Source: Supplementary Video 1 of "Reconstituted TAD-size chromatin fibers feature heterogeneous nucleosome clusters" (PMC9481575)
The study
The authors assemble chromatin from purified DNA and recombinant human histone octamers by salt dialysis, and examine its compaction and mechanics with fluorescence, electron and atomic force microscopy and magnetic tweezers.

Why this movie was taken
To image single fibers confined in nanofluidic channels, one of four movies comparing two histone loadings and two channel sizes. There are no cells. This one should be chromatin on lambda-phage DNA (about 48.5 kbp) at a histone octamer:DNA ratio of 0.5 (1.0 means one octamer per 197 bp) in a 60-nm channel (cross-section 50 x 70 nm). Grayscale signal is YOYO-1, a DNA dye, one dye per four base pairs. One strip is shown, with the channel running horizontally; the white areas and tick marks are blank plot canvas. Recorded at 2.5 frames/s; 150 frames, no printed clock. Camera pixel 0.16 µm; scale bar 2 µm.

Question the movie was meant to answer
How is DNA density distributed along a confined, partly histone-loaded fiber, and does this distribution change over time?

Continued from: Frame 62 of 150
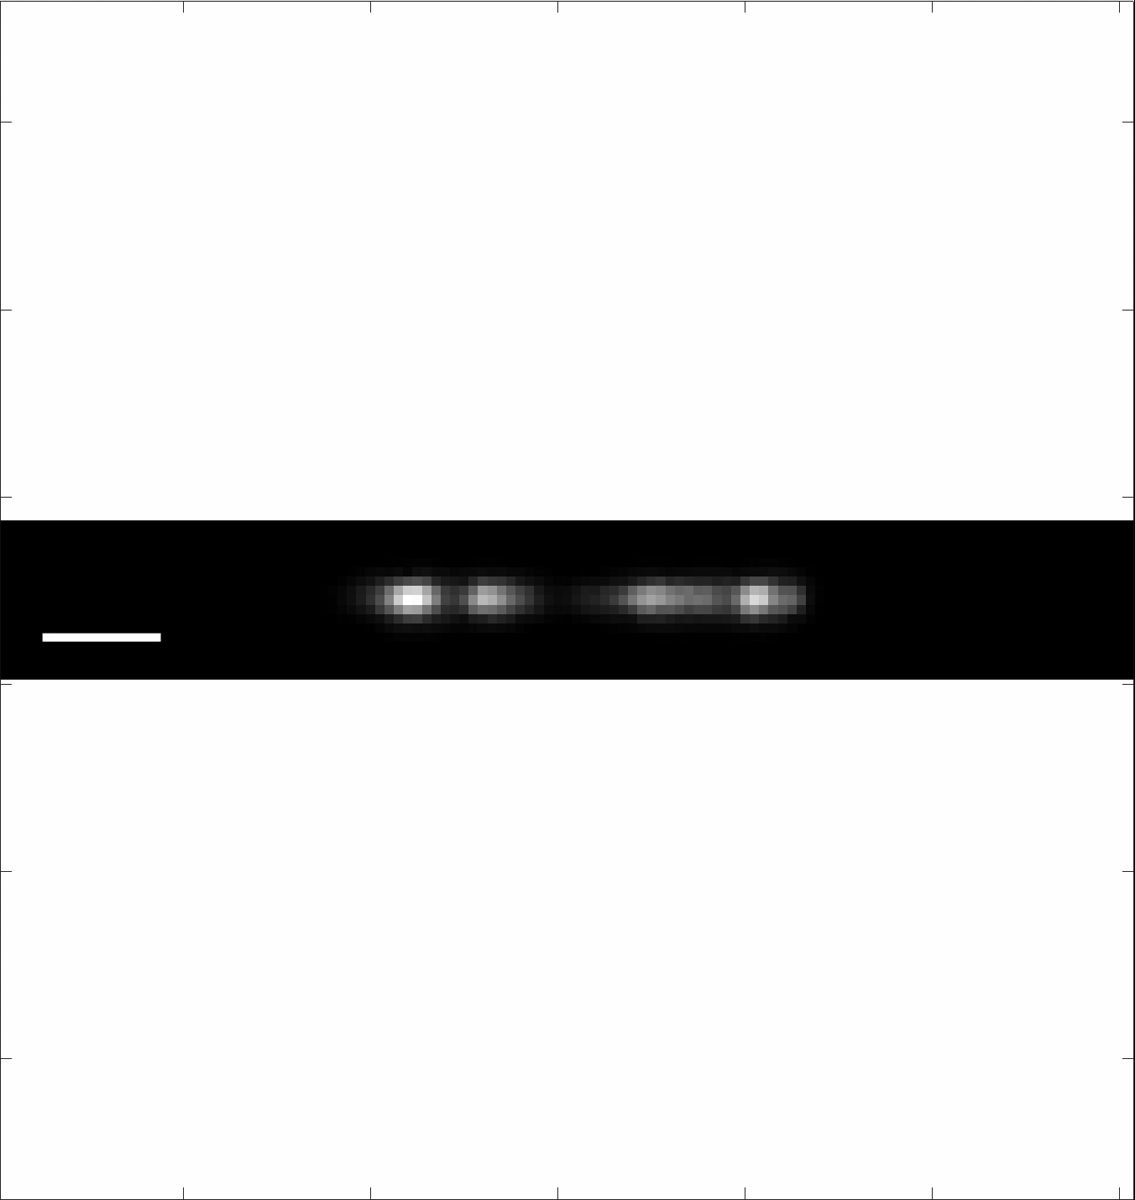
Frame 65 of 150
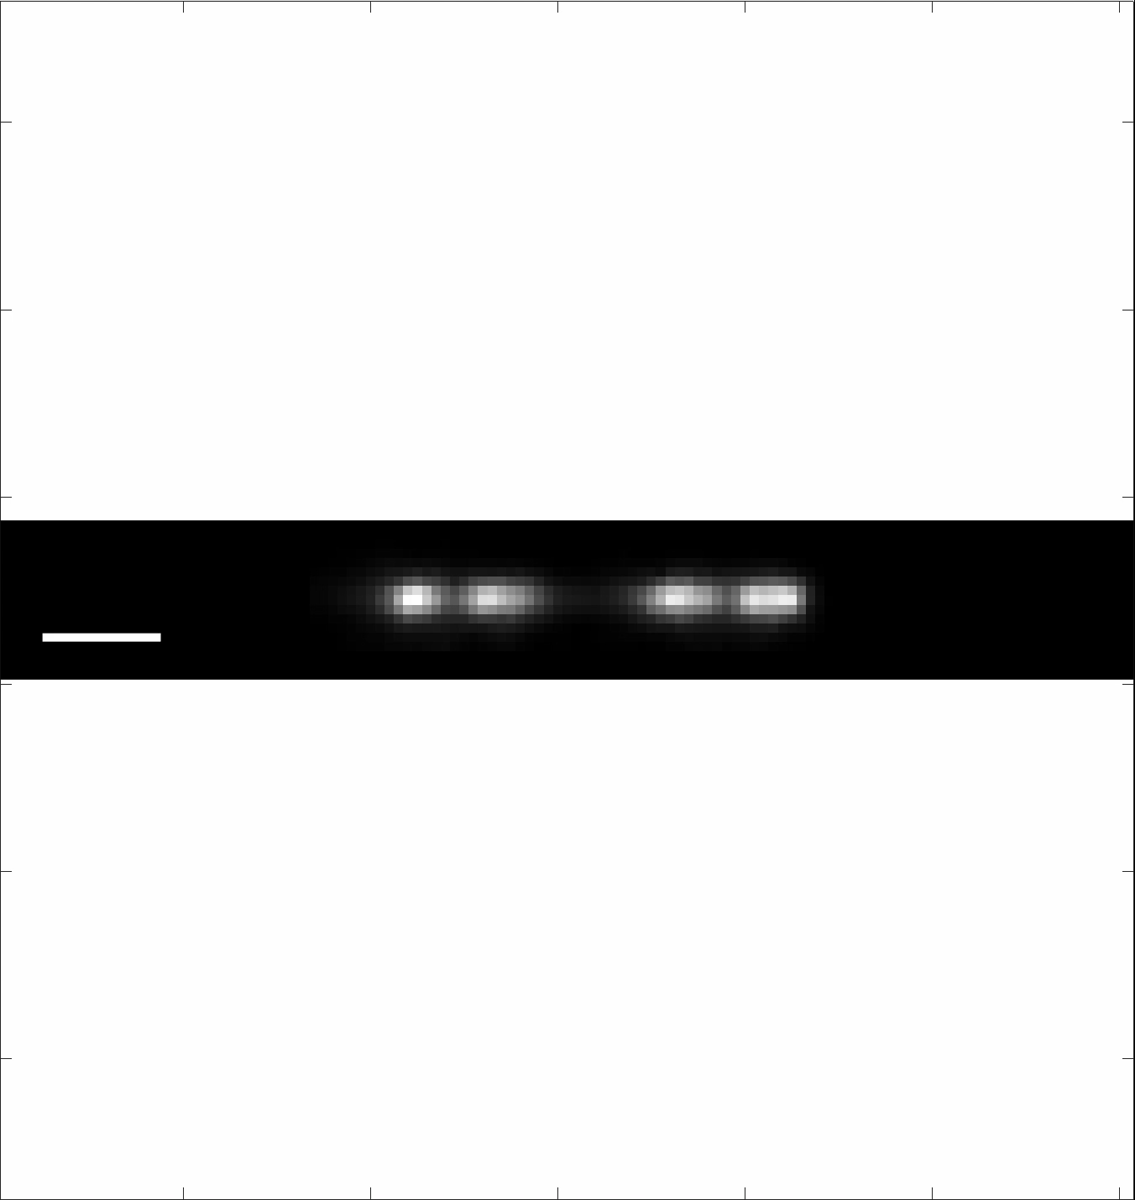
The fiber evens out its DNA density, so that within 1.2 s it holds four dense domains of similar brightness. Most of the change comes from the first focus, whose peak loses about a quarter of its share of the signal within 0.8 s. The far half still holds about a quarter of the DNA signal, as before. Its diffuse DNA re-centres and sharpens modestly into a focus about 1.5 µm inward of the terminal domain, and the gap between them deepens. Much of the far focus's apparent rise is therefore frame rescaling, although its changed position and contrast indicate some real rearrangement, probably thermal.

The second and terminal foci gain in share as the first loses, so some DNA may have left the first focus; transfer all the way to the far end in this time is unproven. A slight defocus lowers the sharp peaks too. The leading pair stays about 1.3 µm apart, with thin DNA still bridging to the far half.

The terminal domain now fills to an edge sharper than optical blur should allow. If processing cuts the signal there, my earlier claims of constant fiber length are less secure.

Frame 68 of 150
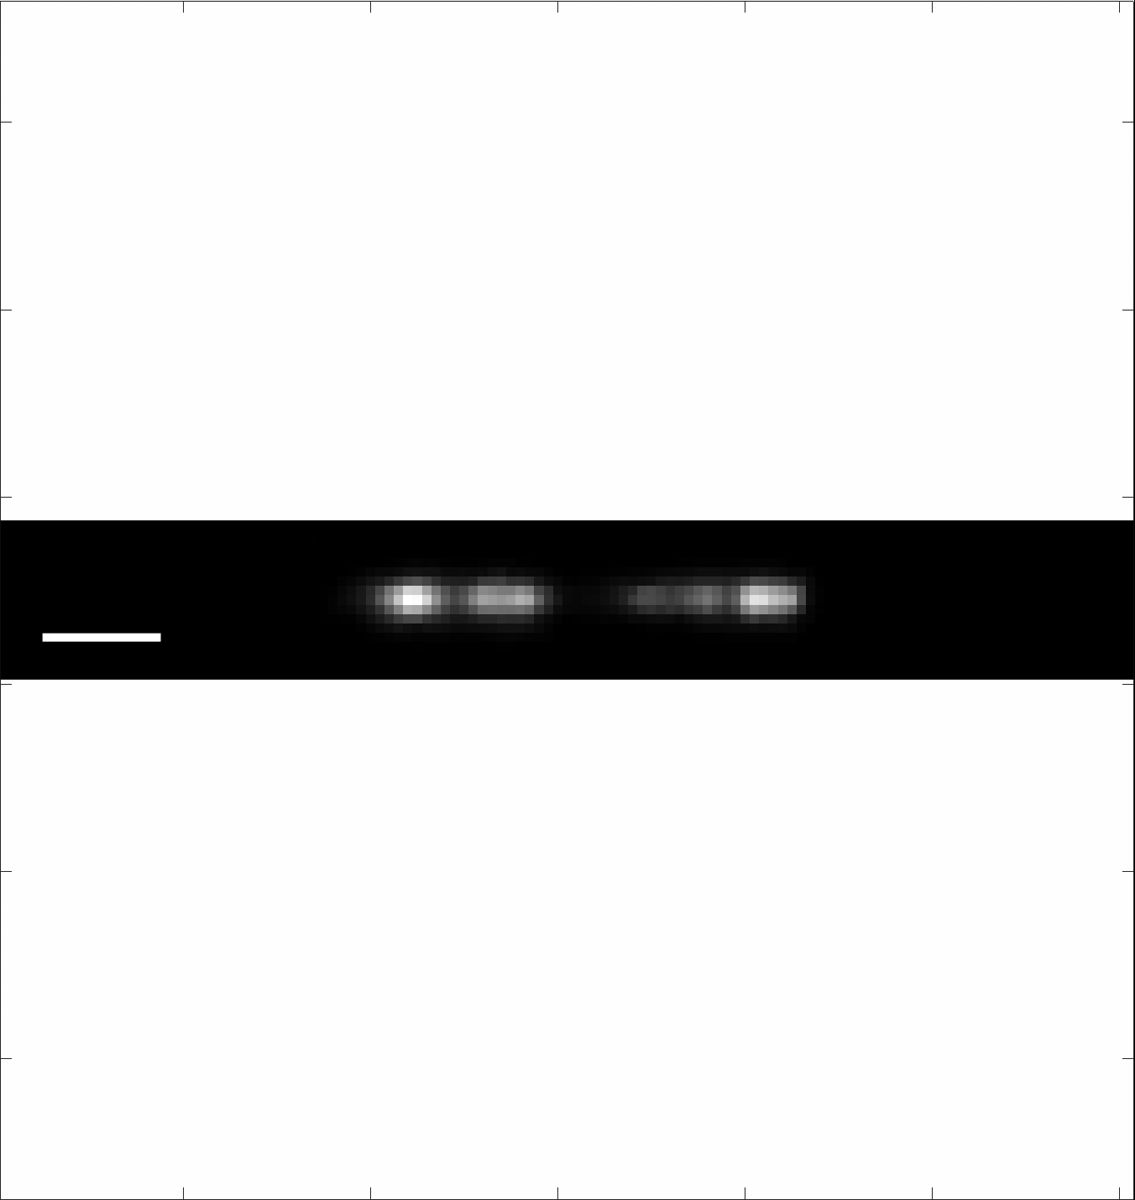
The fiber lets its far focus fall apart within 1.2 s, so that cluster was held only weakly. Its DNA dims and broadens, splits into two faint peaks, and ends as a thin stretch with its denser part about 1 µm inward of the terminal domain. The far region's share of the DNA signal falls from about a quarter to a sixth, so frame rescaling alone cannot explain the loss. Nucleosome contacts probably let go and slack linker spread along the channel.

The terminal domain stays dense, and its peak shifts roughly 0.4 µm to its inner side. Its share of the signal barely changes, so its own DNA probably rearranged, without clear net uptake from the far focus. Its sharp outer edge does not move, which still leaves possible clipping. The first focus regains most of the relative signal that the far region loses; the two are too far apart for direct exchange to be read from this. The second focus flattens into a broad plateau centred about 1.5 µm from the first, which broadens modestly. Both outer domains therefore outlast the far focus, supporting reversible clustering rather than progressive compaction.

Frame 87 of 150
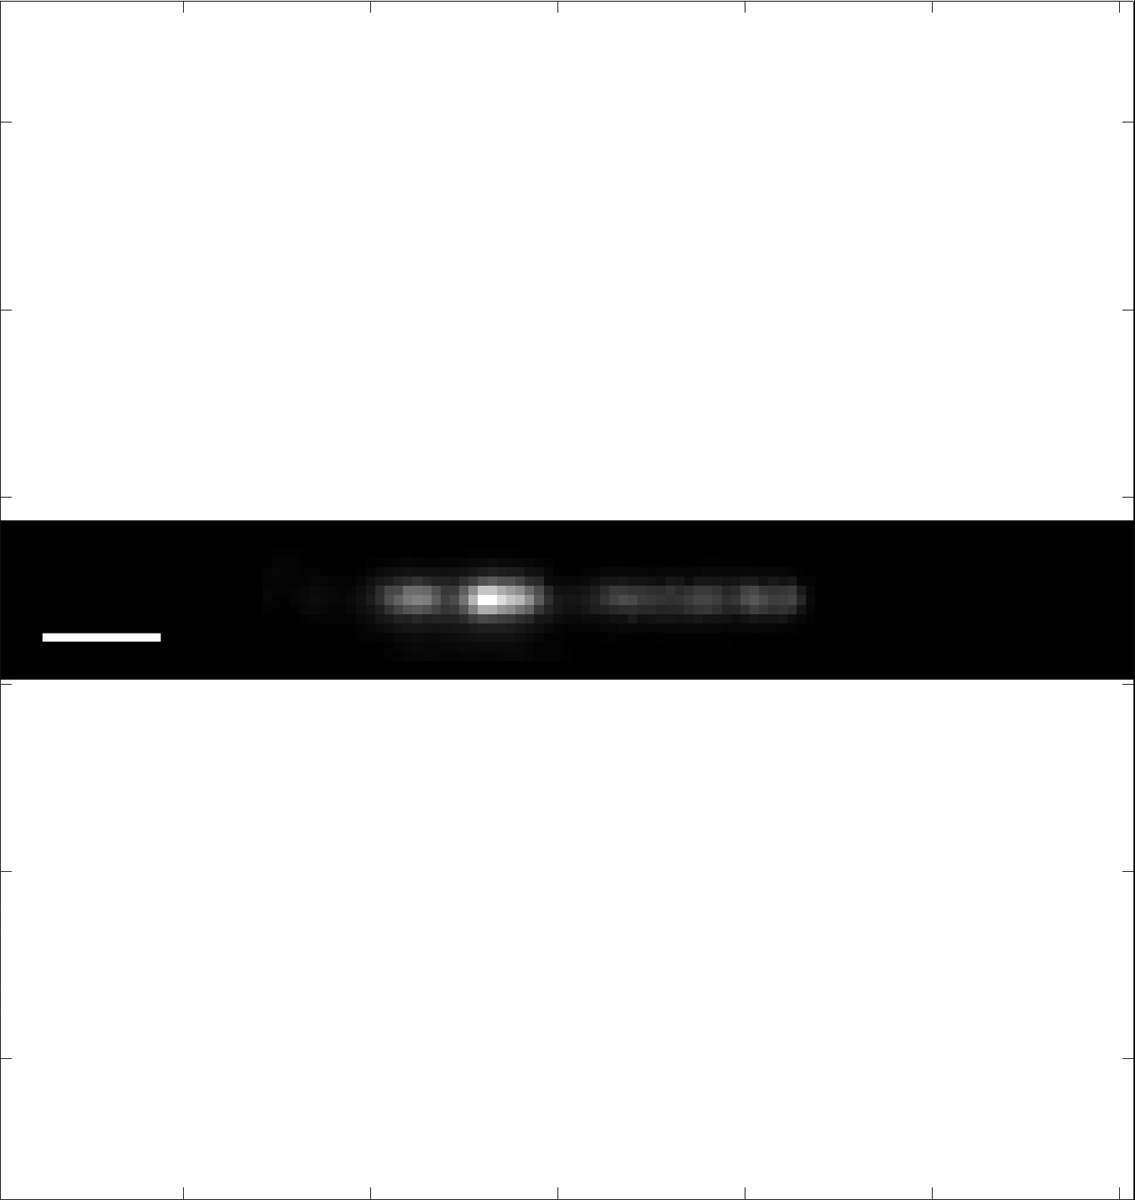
The fiber's far half gathers and loosens again over 7.6 s, ending spread out with no lasting cluster. The terminal domain first loses its density while DNA collects inward, briefly forming one compact focus about 3.7 µm beyond the second. That focus then gives way to two adjacent peaks near the end, and the DNA finally spreads into a nearly even stretch reaching back toward the second focus. Probably weak nucleosome contacts form and release while slack linker redistributes. The terminal domain, which I had grouped with the longer-lived outer domains, is as changeable as the far focus.

When the two peaks formed, the fiber's end faded smoothly inside the usual sharp edge, so it probably retracted slightly and returned; clipping there remains likely.

The leading pair stays about 1.3 µm apart, but the second focus swings past the first twice and now dominates. In the last 1.6 s the first focus falls from over a third of the DNA signal to about a fifth, while the second doubles from a fifth to about two fifths. This opposite change in neighbouring domains suggests that DNA passed across their short linker. The far half also loses some share, so it may have contributed, and total DNA signal is not known.

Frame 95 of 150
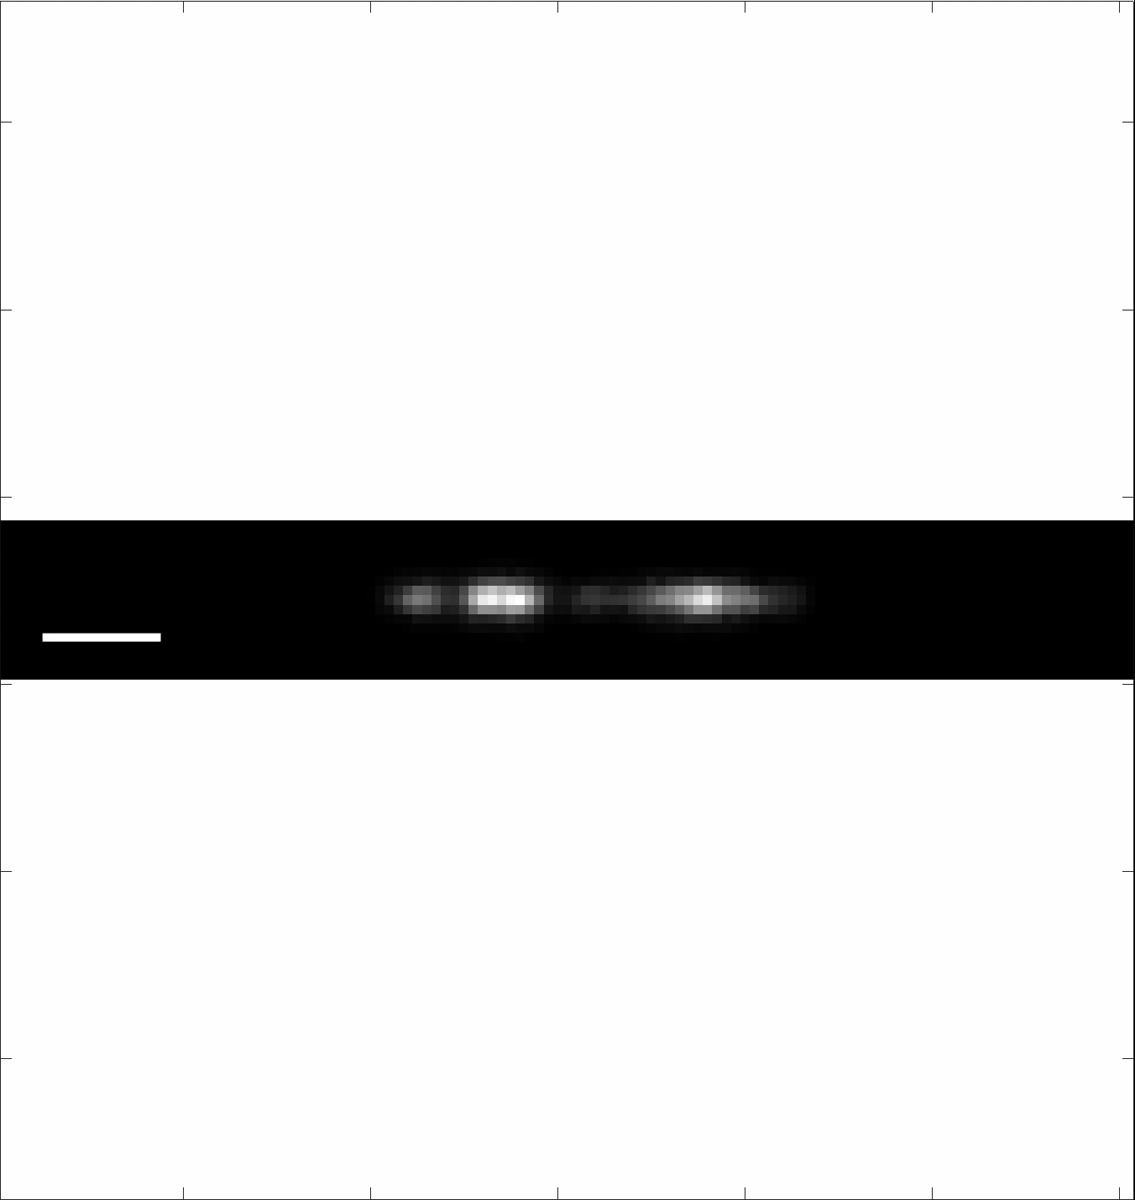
The fiber condenses its spread-out far half back into one dense cluster, drawing DNA from both sides. For the first second or so the far half stays dim and nearly even. Over roughly the next 1.6 s DNA gathers near its centre, and the focus rises to almost the second focus's density. The terminal domain and inner stretch thin as it grows, a changed balance that frame rescaling cannot produce. The fiber's end now fades smoothly, as expected if DNA was pulled inward.

The new cluster sits about 3.4 µm beyond the second focus, close to where the far focus began. This return hints that the segment is relatively nucleosome-rich and re-forms weak contacts after thermal loosening, though slack linker or a fold gathering there would look similar. A faint middle focus also reappears about 1.5 µm beyond the second.

The second focus stays compact but flattens at its peak, while the first fluctuates and remains weaker, about 1.4 µm away. The second focus is thus the steadiest domain over this interval.

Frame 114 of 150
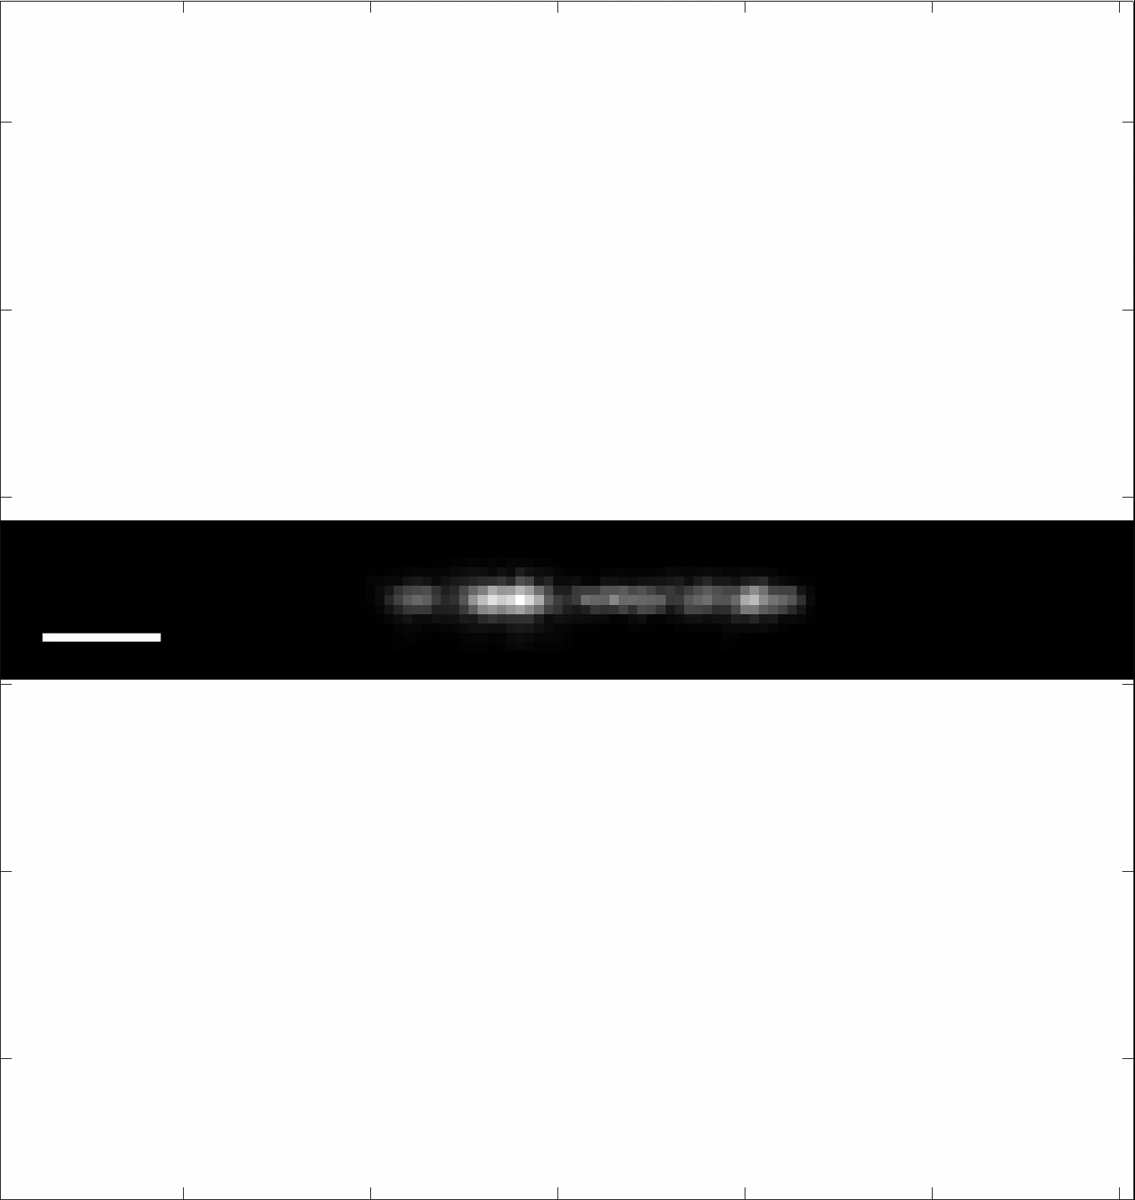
The fiber's far half gathers at nearly the same place twice in 7.6 s but cannot hold the cluster. The dense cluster first broadens, narrows into a weaker focus, then spreads into a diffuse stretch. At about 42 s the terminal end thins and draws in by about 0.6 µm, returning within 2 s. A compact focus next regathers about 3.6 µm beyond the second, matching it in density. It then shifts outward rather than simply dispersing: within 1.2 s it stretches, splits, and leaves most of its density about 0.8 µm nearer the end, 4.2 µm from the second focus, while DNA fills the middle stretch. The return strengthens the idea of a preferred gathering site, probably a nucleosome-rich segment with weak contacts, though recurrent slack or folding remains possible.

The second focus stays dominant or nearly so throughout. Its density shifts between its two sides, so it may hold two unresolved clusters exchanging DNA. The first focus fades, rises until it briefly outshines the second, then fades again, about 1.5 µm away. Its return argues against permanent unravelling. The brief end retraction reverses, so the movie favours reversible redistribution over progressive compaction, although clipping at the terminal end limits length measurement.

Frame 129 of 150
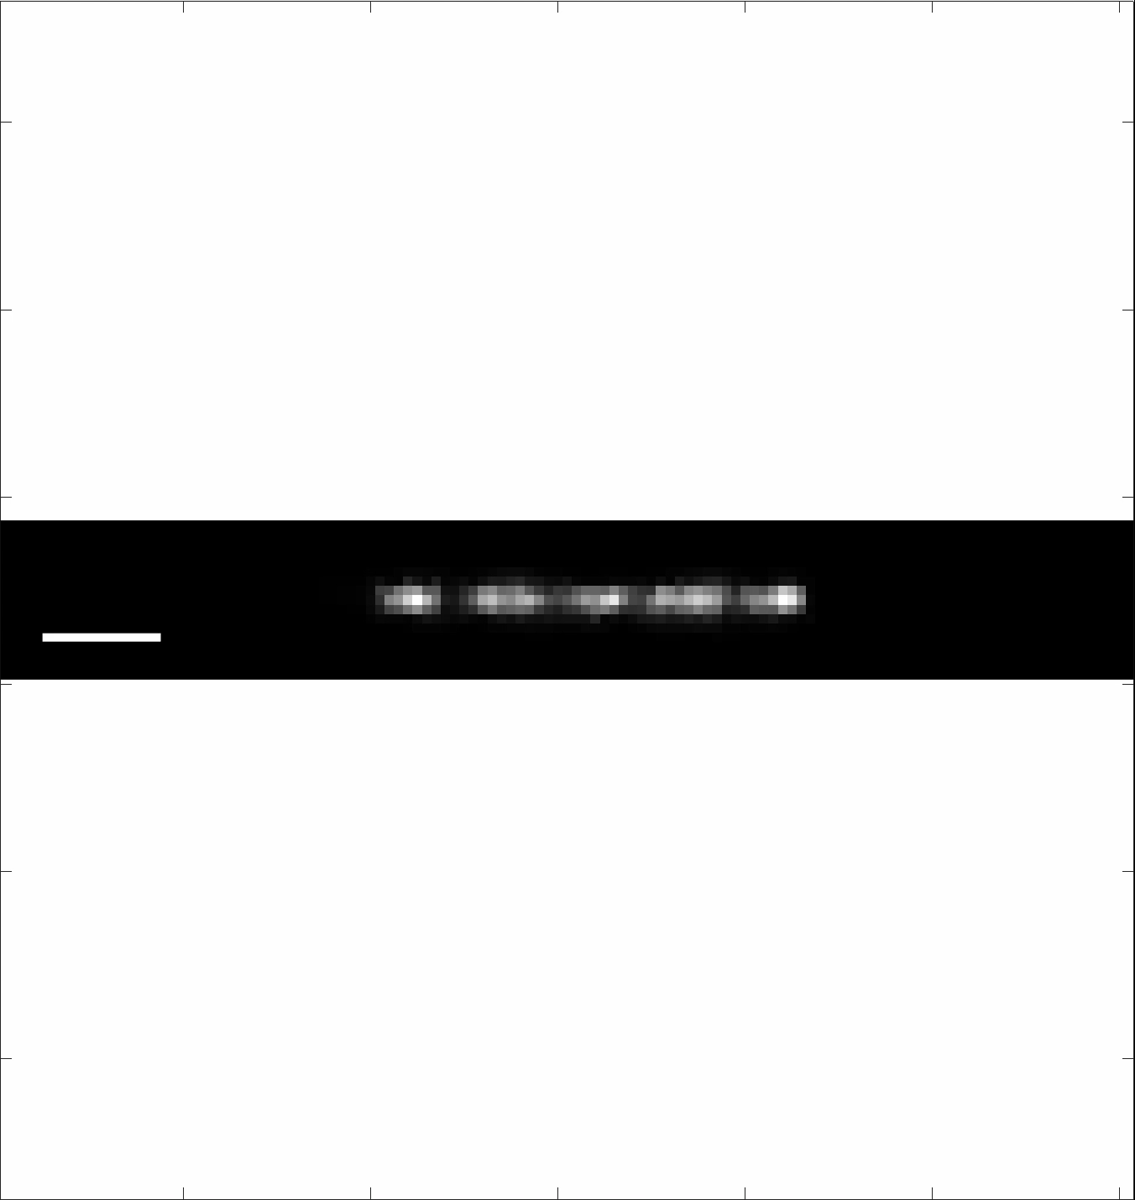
The fiber loses its dominant second focus and, within about 0.8 s, spreads its DNA more evenly among five domains. For most of these 6 s that focus stays densest. The terminal domain first strengthens until it nearly matches the second, then fades and the far half thins, before two peaks form briefly about 3.5 and 4.2 µm beyond it. DNA next gathers nearer, about 2.5 µm out, for one frame outdoing the second focus, before spreading into a broad far cluster. That range of positions weakens the idea of one fixed gathering site.

The second focus narrows, then becomes a weaker plateau as the faint first focus and the terminal domain rise to be brightest. The second's share of the DNA signal halves while the first, middle and terminal domains all gain, so rescaling alone cannot explain the change. DNA probably left the second focus across linkers on both sides, though local regathering remains possible. The second focus, which I called the steadiest, is therefore also loosely held.

The outer peaks remain about 6.2 µm apart, with neighbouring domains spaced roughly 1.5 µm apart, again without visible net compaction. The terminal edge is still probably clipped.

